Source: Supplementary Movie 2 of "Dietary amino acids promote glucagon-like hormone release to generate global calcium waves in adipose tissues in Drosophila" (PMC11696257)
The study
The authors film calcium in the fat body of Drosophila (the fly's counterpart of liver and adipose tissue), in living animals and in dissected tissue, and ask what controls its calcium activity.

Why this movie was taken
It belongs to a set of co-culture tests in which fat body dissected from third-instar larvae is kept in Schneider's medium alone or with another larval organ. Fat body cells express the calcium sensor GCaMP5G (Fb>GCaMP5G), brighter when calcium rises. Left: fat body alone. Right: fat body with dissected larval brains; the brains usually float outside the imaged field. Top row: GCaMP5G intensity on a linear colour scale, dark/blue low, yellow to white high. Bottom row: the same tissue after subtracting the time-averaged image, so that constant signal is removed, with tissue edges drawn as thin outlines by software. Cells damaged in dissection can have constantly high signal. The clock reads min:s, 00:00 to 16:35, about 5 s per frame. The scale bar is probably 500 µm (from the matching figure; not stated for the movie).

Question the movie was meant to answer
What does calcium do over time in isolated fat body, and does it differ when brains are in the culture?

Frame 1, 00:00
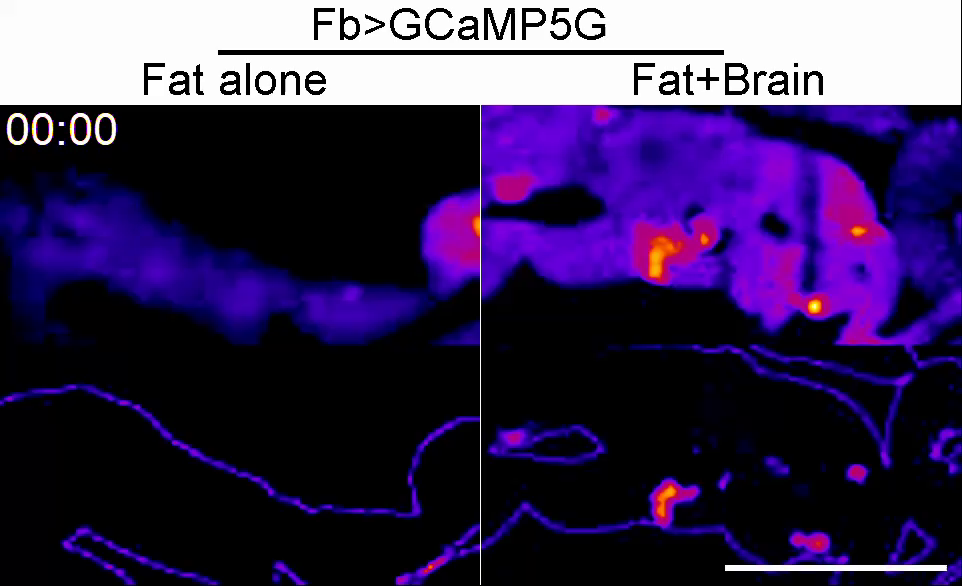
The larval fat body is a sheet of large, lipid-filled cells that store nutrients, sense them and secrete proteins into the hemolymph. In many cells, calcium enters the cytosol from the ER through IP3 receptors or across the plasma membrane, and pumps clear it again. Where gap junctions link neighbours, a local rise can spread as a wave; in Drosophila wing discs such waves need the IP3 receptor, the ER calcium pump and innexin 2 (PMC4980486), and the fat body probably uses similar parts. Dissection cuts this tissue off from circulating hormones, so the culture asks whether its cells generate calcium activity themselves or need a factor released by another organ, here the brain.

At the start, the isolated fat body is mostly quiet: GCaMP5G is low and even along the strip. The brighter lobe at its end disappears after average subtraction, so its signal is largely steady, perhaps from damaged cells; only a small streak at a lower tissue edge remains. With brains present, several foci stand above their own time average, including a bent patch probably one or a few cells wide, so calcium is transiently raised there. Much of the surrounding brightness is constant and could reflect sensor level or tissue thickness. One frame cannot show whether these foci spread, or whether brains cause them.

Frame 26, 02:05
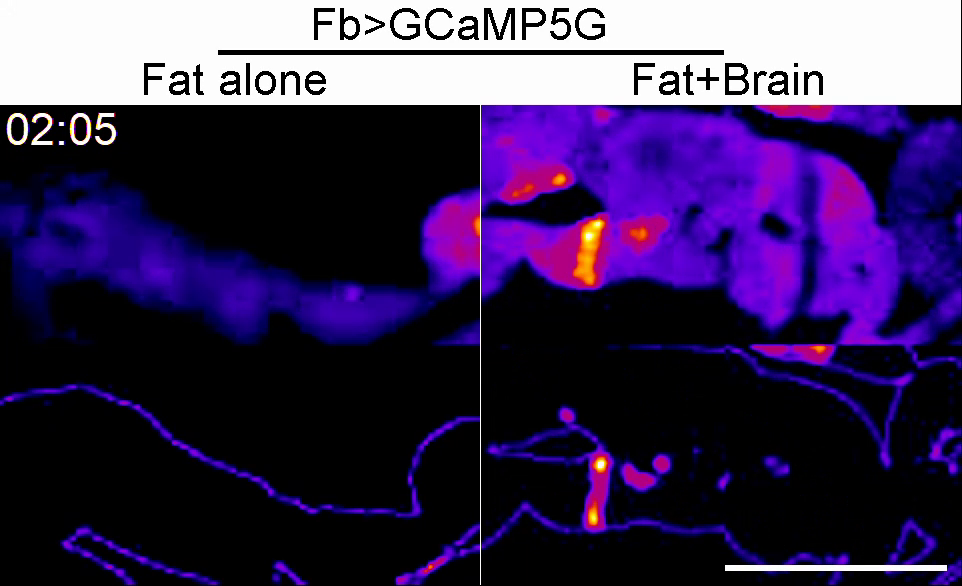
With brains in the culture, the fat body relays calcium rises from cell to cell as travelling waves. Activity in the lower broad sheet ran into the inner end lobe by 00:35 and then up both sides of its fold. Meanwhile a patch lit at 00:30 in the quiet upper broad sheet and opened into a broken ring by 00:55, which suggests a local start. The ring's near side met the lobe wave beside the gap at about 01:05-01:15 and the joined activity swept the upper lobe by 01:35, while the far side ran into the upper arm. Another front entered the narrow strip and by 02:05 was a band spanning it, with a sharp leading edge and a dimmer wake. It advances at roughly 5-6 µm/s if the scale bar is 500 µm.

Cells behind the fronts return toward baseline, and the end lobe is now largely quiet, so these are transients rather than damage. Probably IP3 or calcium passes through gap junctions and triggers ER release in the next cell, with a refractory period behind; brain factors might make cells excitable rather than steer each wave.

Isolated fat body stays quiet. Its edge streak never changes, so it is probably not a calcium event.

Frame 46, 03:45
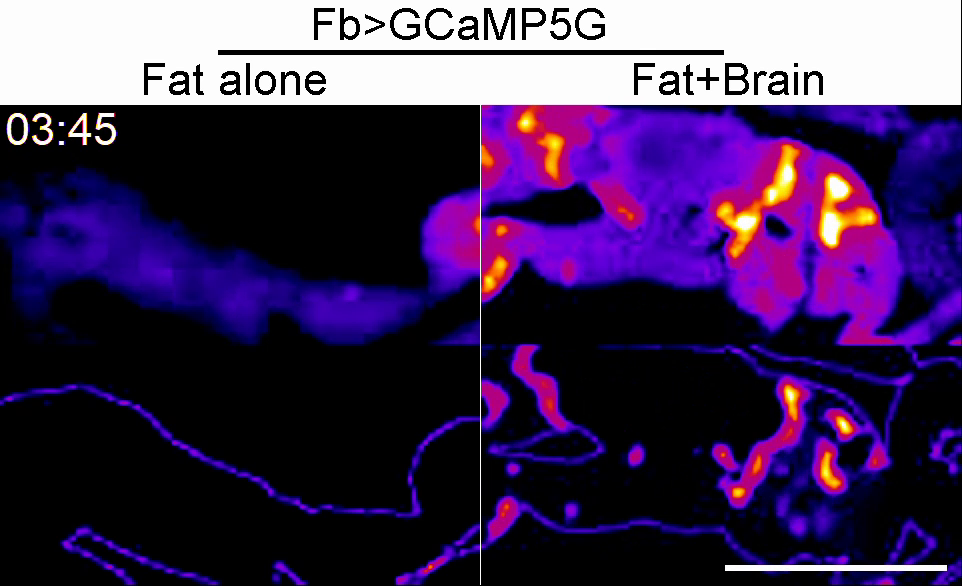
With brains present, the fat body keeps producing waves and routes them through the whole sheet. The front in the narrow strip reached the broad part at 02:20-02:40, again at about 5 µm/s if the bar is 500 µm. From 02:30 a separate patch rose in the upper broad sheet, ahead of that front, and by 02:50 it had opened into arcs around a quieter centre. It lies where the 00:30 patch arose and fired two minutes later, so these cells probably start waves repeatedly. By 03:10 fronts were moving apart, one back along the other arm of the sheet and one into the end lobe.

Beyond the dark fold in that lobe, a focus appeared at 03:10, before the main front arrived, so it probably started on its own. The lobe, quiet at 02:05, is now strongly active, so its cells can fire again within minutes. This fits calcium stores and release channels recovering after each wave. The freshly crossed strip stays mostly quiet, consistent with refractoriness. A diffuse excitatory factor acting on a few especially excitable cells would fit both the repeated site and the scattered foci, though neither is shown.

Isolated fat body remains silent.

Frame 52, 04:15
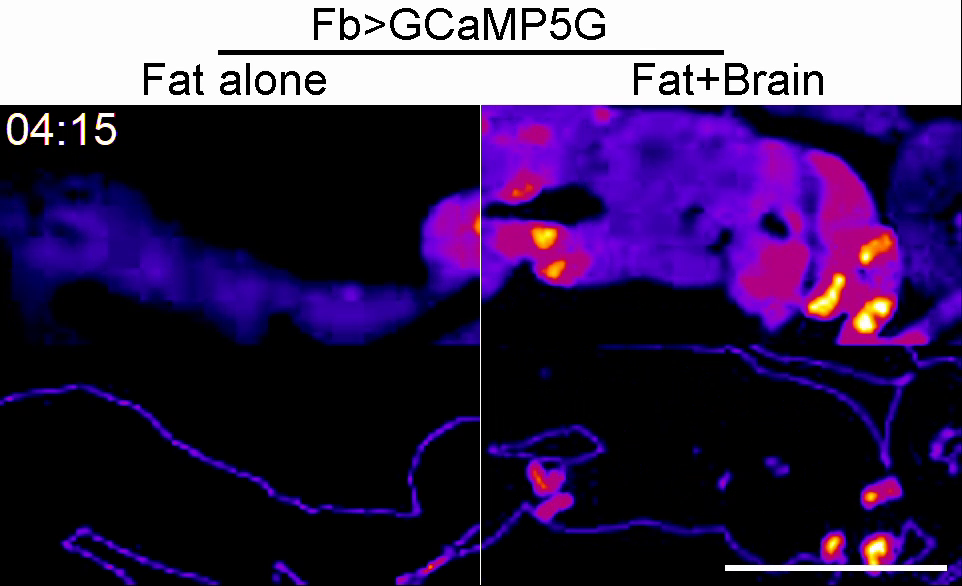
With brains present, calcium waves are now extinguishing one another while another enters tissue that has recovered. In the upper arm, two fronts converged at 03:50-03:55, merged into one active patch and had largely faded by 04:05. Neither emerged beyond the other, as expected if each meets refractory cells behind its opponent. The end lobe became broadly active around its dark fold by 03:55, then most of its inner half dropped out by 04:10, leaving foci toward the lower outer margin. The inner cells remain moderately bright in raw GCaMP5G, so calcium may be clearing slowly, although their average signal is also high.

From 04:00 a fresh front advanced along the narrow strip, again at roughly 5 µm/s if the bar is 500 µm. These outer strip cells last began to fire near 01:30, so they can conduct again after about two and a half minutes. A small focus at the strip's edge was active ahead of the front, suggesting local excitability.

Isolated fat body remains silent.

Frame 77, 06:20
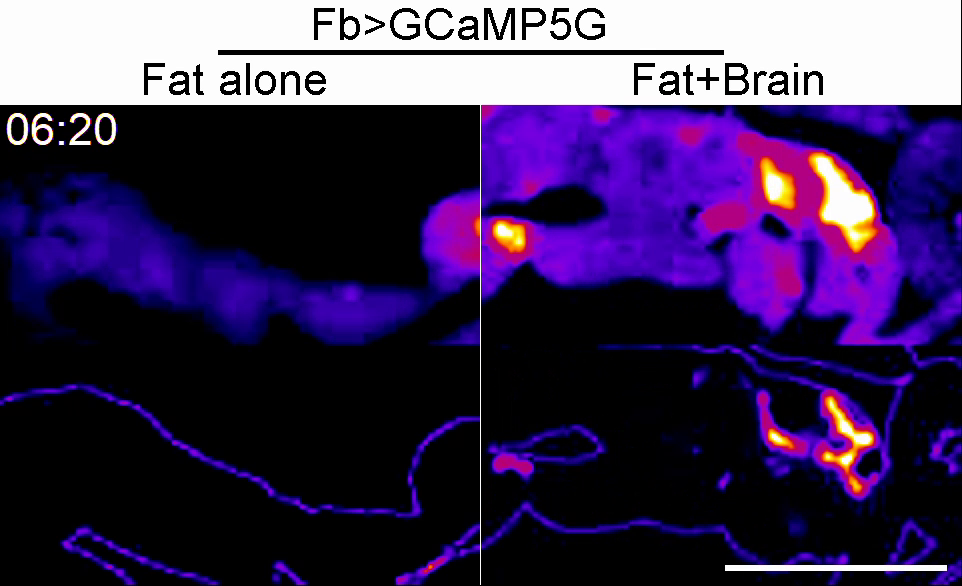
With brains present, the fat body starts a wave inside the sheet and re-excites recovered tissue. At 04:25-04:30 cells near the upper broad margin fired as a C-shaped ring in tissue that had gone quiet, the third start there at about two-minute spacing. It widened by 04:55 at roughly 2-3 µm/s if the bar is 500 µm, with a quiet centre that probably holds refractory cells.

The strip front shrank as the ring neared. By 05:20 an oblique front crossed the sheet; the two probably fused and ran on into excitable cells. Another front moved back into the upper arm, met one coming from its outer end and died with it by about 06:05. A focus in the lower inner lobe lit at 05:25, ahead of the sheet's fronts.

At 05:50 a small focus appeared by itself at the inner lobe's upper margin; by 06:20 the end lobe fires on both sides of its fold, and a new front enters the strip. Lobe and strip both recur after about two and a half minutes, possibly set by recovery of IP3 receptors and ER stores.

Isolated fat body shows no wave; a small patch in a separate piece at the field margin brightens weakly at 04:40-05:05.

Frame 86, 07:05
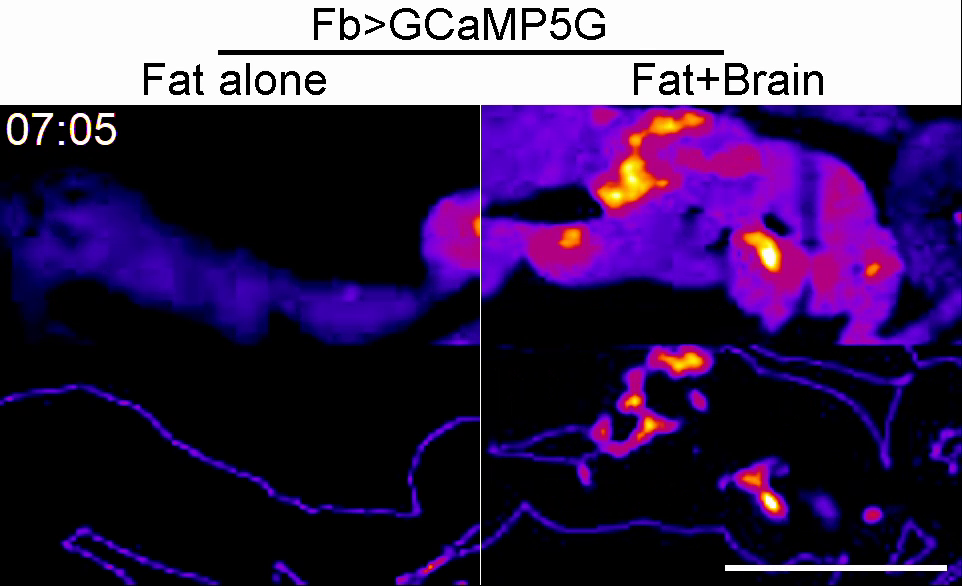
With brains present, the upper broad sheet sends out its fourth wave, again about two minutes after the last. This time the tissue was not fully quiet beforehand: faint foci persisted there from 06:00, strengthened after 06:30 and opened into opposing arcs by 06:50. A lingering remnant could therefore have been re-amplified, or the recurrent start cells fired again. The arc heading toward the strip grew into a long front, at roughly 4 µm/s if the bar is 500 µm, absorbing a focus that had arisen ahead of it. The opposite arc shrank by 07:05 as it approached recently active cells near the end lobe, consistent with refractoriness there. Recurrence at one place points to a few especially excitable cells, which a diffuse brain factor could sensitize.

In the strip, an edge focus fired ahead of the front, merged with it by 06:50 and narrowed to a small spot at the slit tip by 07:05, still alive. The end-lobe activity shrank to small foci; one near the gap in the inner lobe then re-expanded downward, so a narrow group of cells can keep a wave alive.

Isolated fat body has no wave; only its marginal piece brightens weakly again at 07:00-07:05.

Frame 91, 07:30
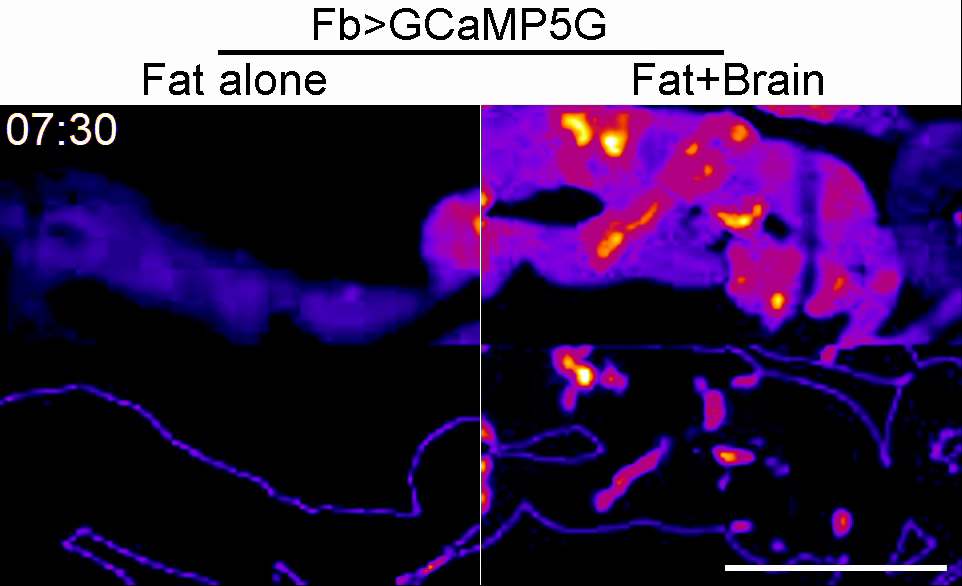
With brains present, the upper broad sheet's latest wave has split into separate runs. One front spread into the upper arm, and weaker ones advanced toward the end lobe. The strip's small remnant at the slit tip brightened by 07:15, moved into the broad sheet and joined a lower piece of the wave between 07:20 and 07:30. Their oblique band suggests that converging fronts can drive excitable cells together, though part may be blocked by recently fired tissue.

In the inner lobe, the narrow active group broke into foci running down its margin. A focus then rounded the fold's lower end and climbed the outer side by 07:30, so cells there probably form a conducting bridge. Another focus crept back past the gap toward the broad sheet.

At 07:25-07:30 cells at the strip's outer end fire again, less than 90 s after their last peak near 06:05-06:15. Whether the rest of the strip has recovered enough to conduct is not yet visible.

Isolated fat body shows no wave; the weak patch in its marginal piece fades by 07:15.

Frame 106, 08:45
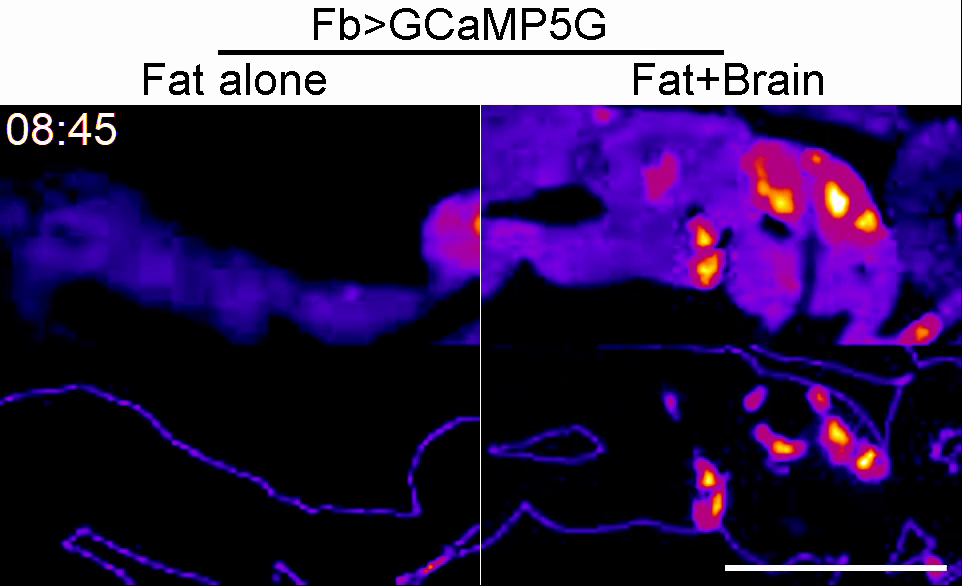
With brains present, the fat body lets some waves fail and starts others. The front at the strip's outer end stalled near its entry and was gone by 08:10, so those cells fired but did not recruit the strip, which was probably still refractory. In the broad sheet, the oblique front and the focus backing out of the inner lobe converged into one line by 08:10, and most of it then faded, as expected for colliding waves. Two remnants outlived the collision. One lingered at the lower edge, and by 08:45 bright foci stood just ahead of it by the lobe border. The other shrank to a spot beside the gap and crept back up into the broad sheet at roughly 3 µm/s if the bar is 500 µm. The upper-arm wave died by about 08:35.

The upper inner lobe began firing at 08:15 from the same spot as at 05:50, and by 08:45 activity reached toward the gap and beyond the fold. This suggests a second recurrent start site.

Isolated fat body shows its strongest event: a patch about 45 µm across, one or a few cells, brightened in its end lobe at 07:50-08:25, without spreading.

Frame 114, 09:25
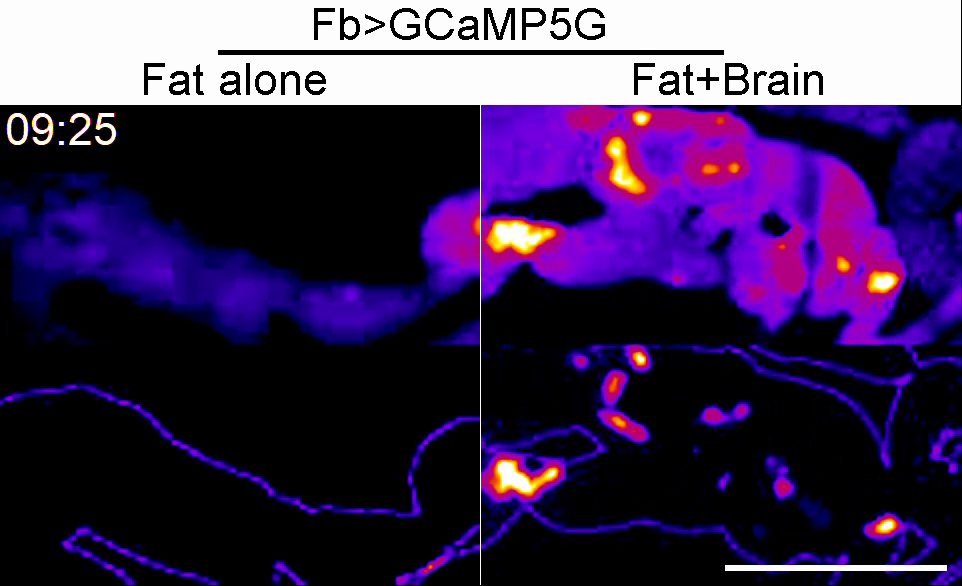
With brains present, the upper broad sheet sends out its next wave, about two minutes after the last, but a survivor of the previous one seems to take part. The remnant that had crept up from the 08:10 collision reached the usual start region as a faint spot at 08:45-08:50 and opened by 09:00 into a broken ring around a quiet centre. Either the remnant found recovered cells and re-expanded, or the recurrent start cells fired as it arrived. Activity from the upper inner lobe met the ring's near side at 09:05. That side then shrank to two foci by 09:25, probably boxed in by cells that had just fired, while the opposite arc pushed toward the upper arm at roughly 3 µm/s if the bar is 500 µm.

In the end lobe, the wave swept down the outer side of the fold and narrowed to a focus at its lower margin. The foci by the lobe border crept a short way along the lower edge of the broad sheet and died by 09:25, consistent with residual refractoriness.

From 09:15 cells in the outer strip, beside the slit, fired strongly; whether the strip conducts is unclear.

Isolated fat body is silent again.

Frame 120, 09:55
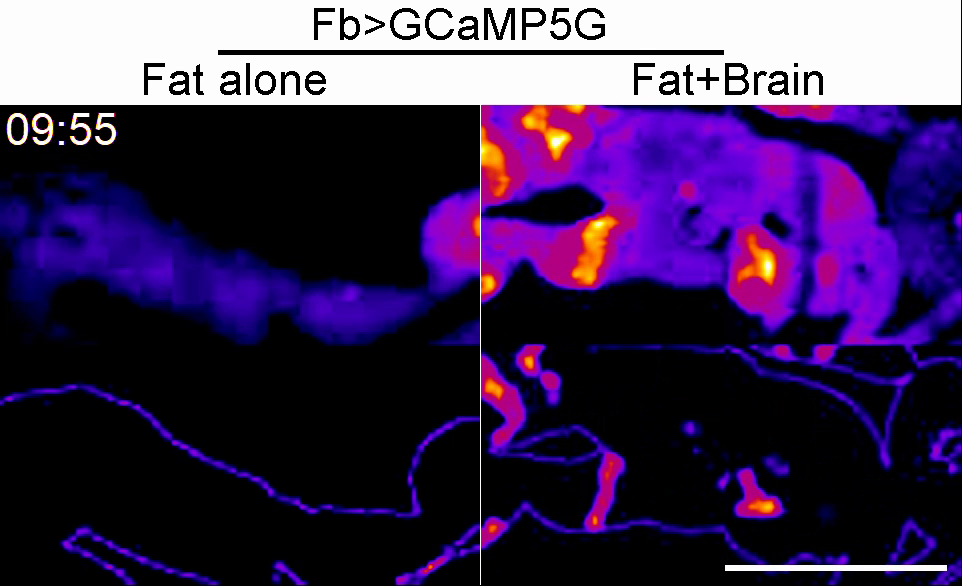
With brains present, the strip wave conducts, and it seems to have begun at the strip's outer end rather than simply entering from outside. The bright patch there split by 09:30 into fronts moving apart, with quieting cells between them. The inward front spanned the strip by 09:40 and advanced at roughly 5-6 µm/s if the bar is 500 µm. Another front appeared in the outer upper arm from 09:40, probably the other branch passing around the slit between arm and strip. It now faces the remnants of the ring's arc.

That arc had rejoined by 09:35 and then broken up. Its lower piece rounded the slit tip, shrank and met the strip front at 09:50; the merged band persists, but whether it will invade the sheet's recently fired cells is unclear. The boxed-in foci died by 09:35.

As the outer end-lobe focus faded, cells at the inner lobe's lower margin fired at 09:35 and recruited cells above. A local start or a hidden path around the fold would both fit.

Isolated fat body stays silent.

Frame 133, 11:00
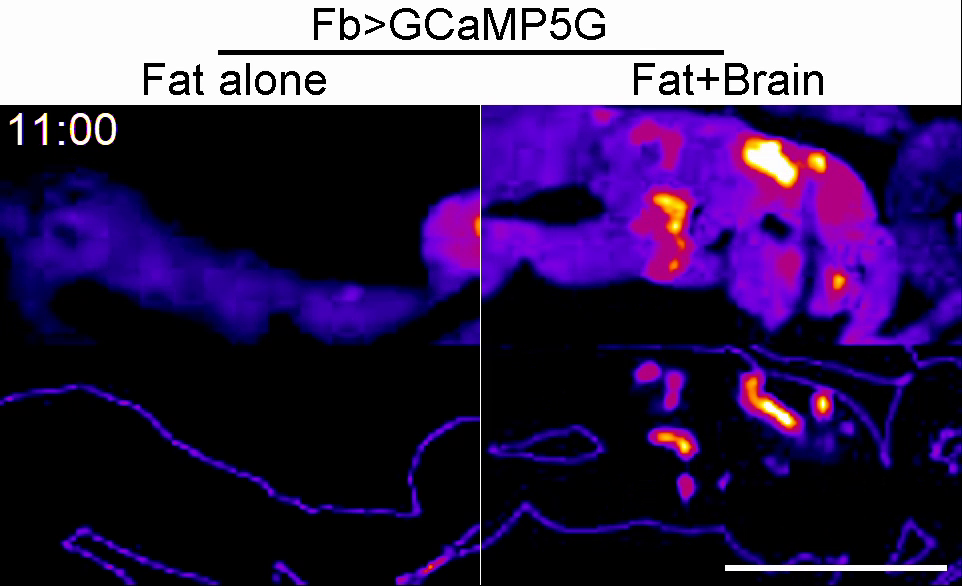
With brains present, the strip wave answers the question left open at 09:55: it does invade the recently fired broad sheet, but only just. The front narrowed to a small focus by 10:30 while slowing to roughly 3-4 µm/s if the bar is 500 µm, then widened from 10:40 into a broken column by 10:50. Probably only a few cells had recovered enough to relay it, and more became excitable as it advanced. From 10:55 separate foci lit in the upper broad sheet above the column, about two minutes after that region's last start, so its own cells probably fired too.

In the upper arm, the facing fronts merged by 10:05 and died by 10:40, as in earlier collisions. Inner-lobe activity shrank, then a focus at the fold's lower end climbed the outer side, supporting the cell bridge proposed at 07:30. The upper inner lobe began firing at 10:45 with no front visibly feeding it, and is now intense. It started at the same spot at 05:50 and 08:15, so it looks like a second recurrent start site with a period near two and a half minutes; a hidden contact with the neighbouring tissue piece cannot be excluded.

Isolated fat body stays silent.

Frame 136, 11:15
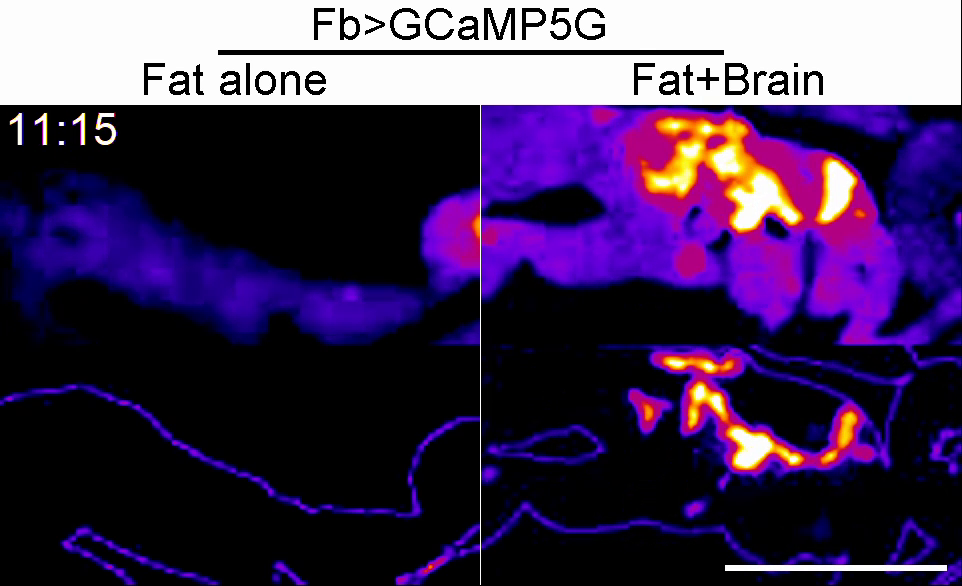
With brains present, the upper end lobe drives a wave that spreads in both directions while a second wave meets it from the broad sheet. Cells on the two sides of the fold brightened as separate patches, then joined by 11:15 into an arc hanging from the upper margin, with quieter cells inside. The arc moves down toward the gap at roughly 5 µm/s if the bar is 500 µm, and its shape supports a local start near that margin, so the fold does not block relay there.

The column from the strip lost its lower part to a fading focus, but its upper part intensified. By 11:10 weak activity bridged the two waves, and by 11:15 much of the upper broad sheet was strongly active. This fits fronts converging on recovered cells, perhaps with that region's own two-minute firing added; whether they will extinguish each other is not yet visible.

The focus climbing the outer lobe died by 11:10, short of the arc. Isolated fat body stays silent.

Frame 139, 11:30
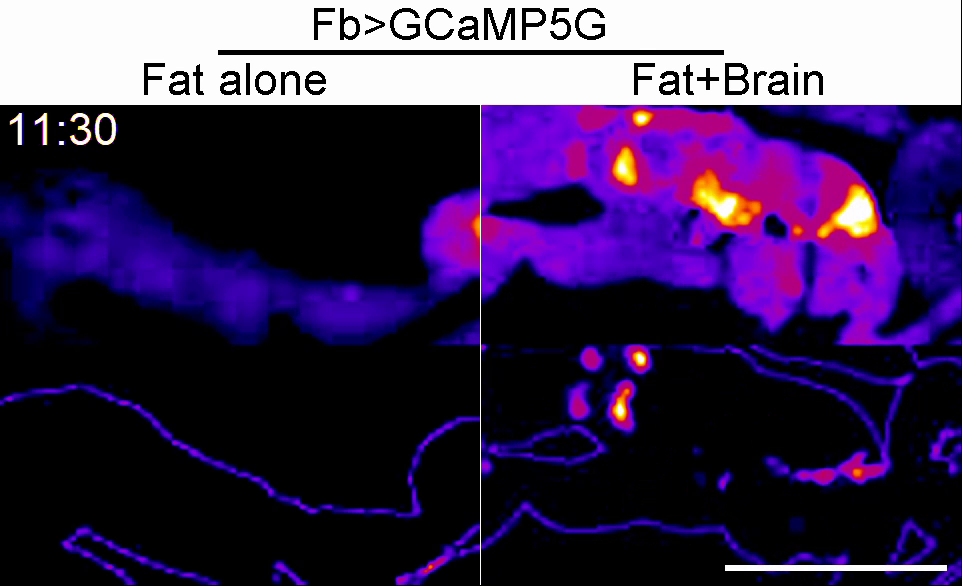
With brains present, the fat body resolves the meeting in the broad sheet: the converging waves largely extinguish each other. The bridge between them broke by 11:20, and the strong patch beside the gap shrank to one focus by 11:25, then dropped out after subtraction. These cells stay bright in raw GCaMP5G, so calcium is probably still clearing, but no front continues through them, as expected if each wave met refractory cells.

On the far side, the sheet's activity escapes toward the upper arm, at roughly 4 µm/s if the bar is 500 µm. From 11:25, two more foci lit up ahead of it, with quieter cells between; these could be local firing or another front arriving through the arm.

The end-lobe arc flattened into a line across the lobe by 11:30. Its inner stretch beside the fold weakened, perhaps because cells there fired not long before, but its outer part stays strong in raw GCaMP5G and is still descending, so the wave remains alive there.

Isolated fat body stays silent.

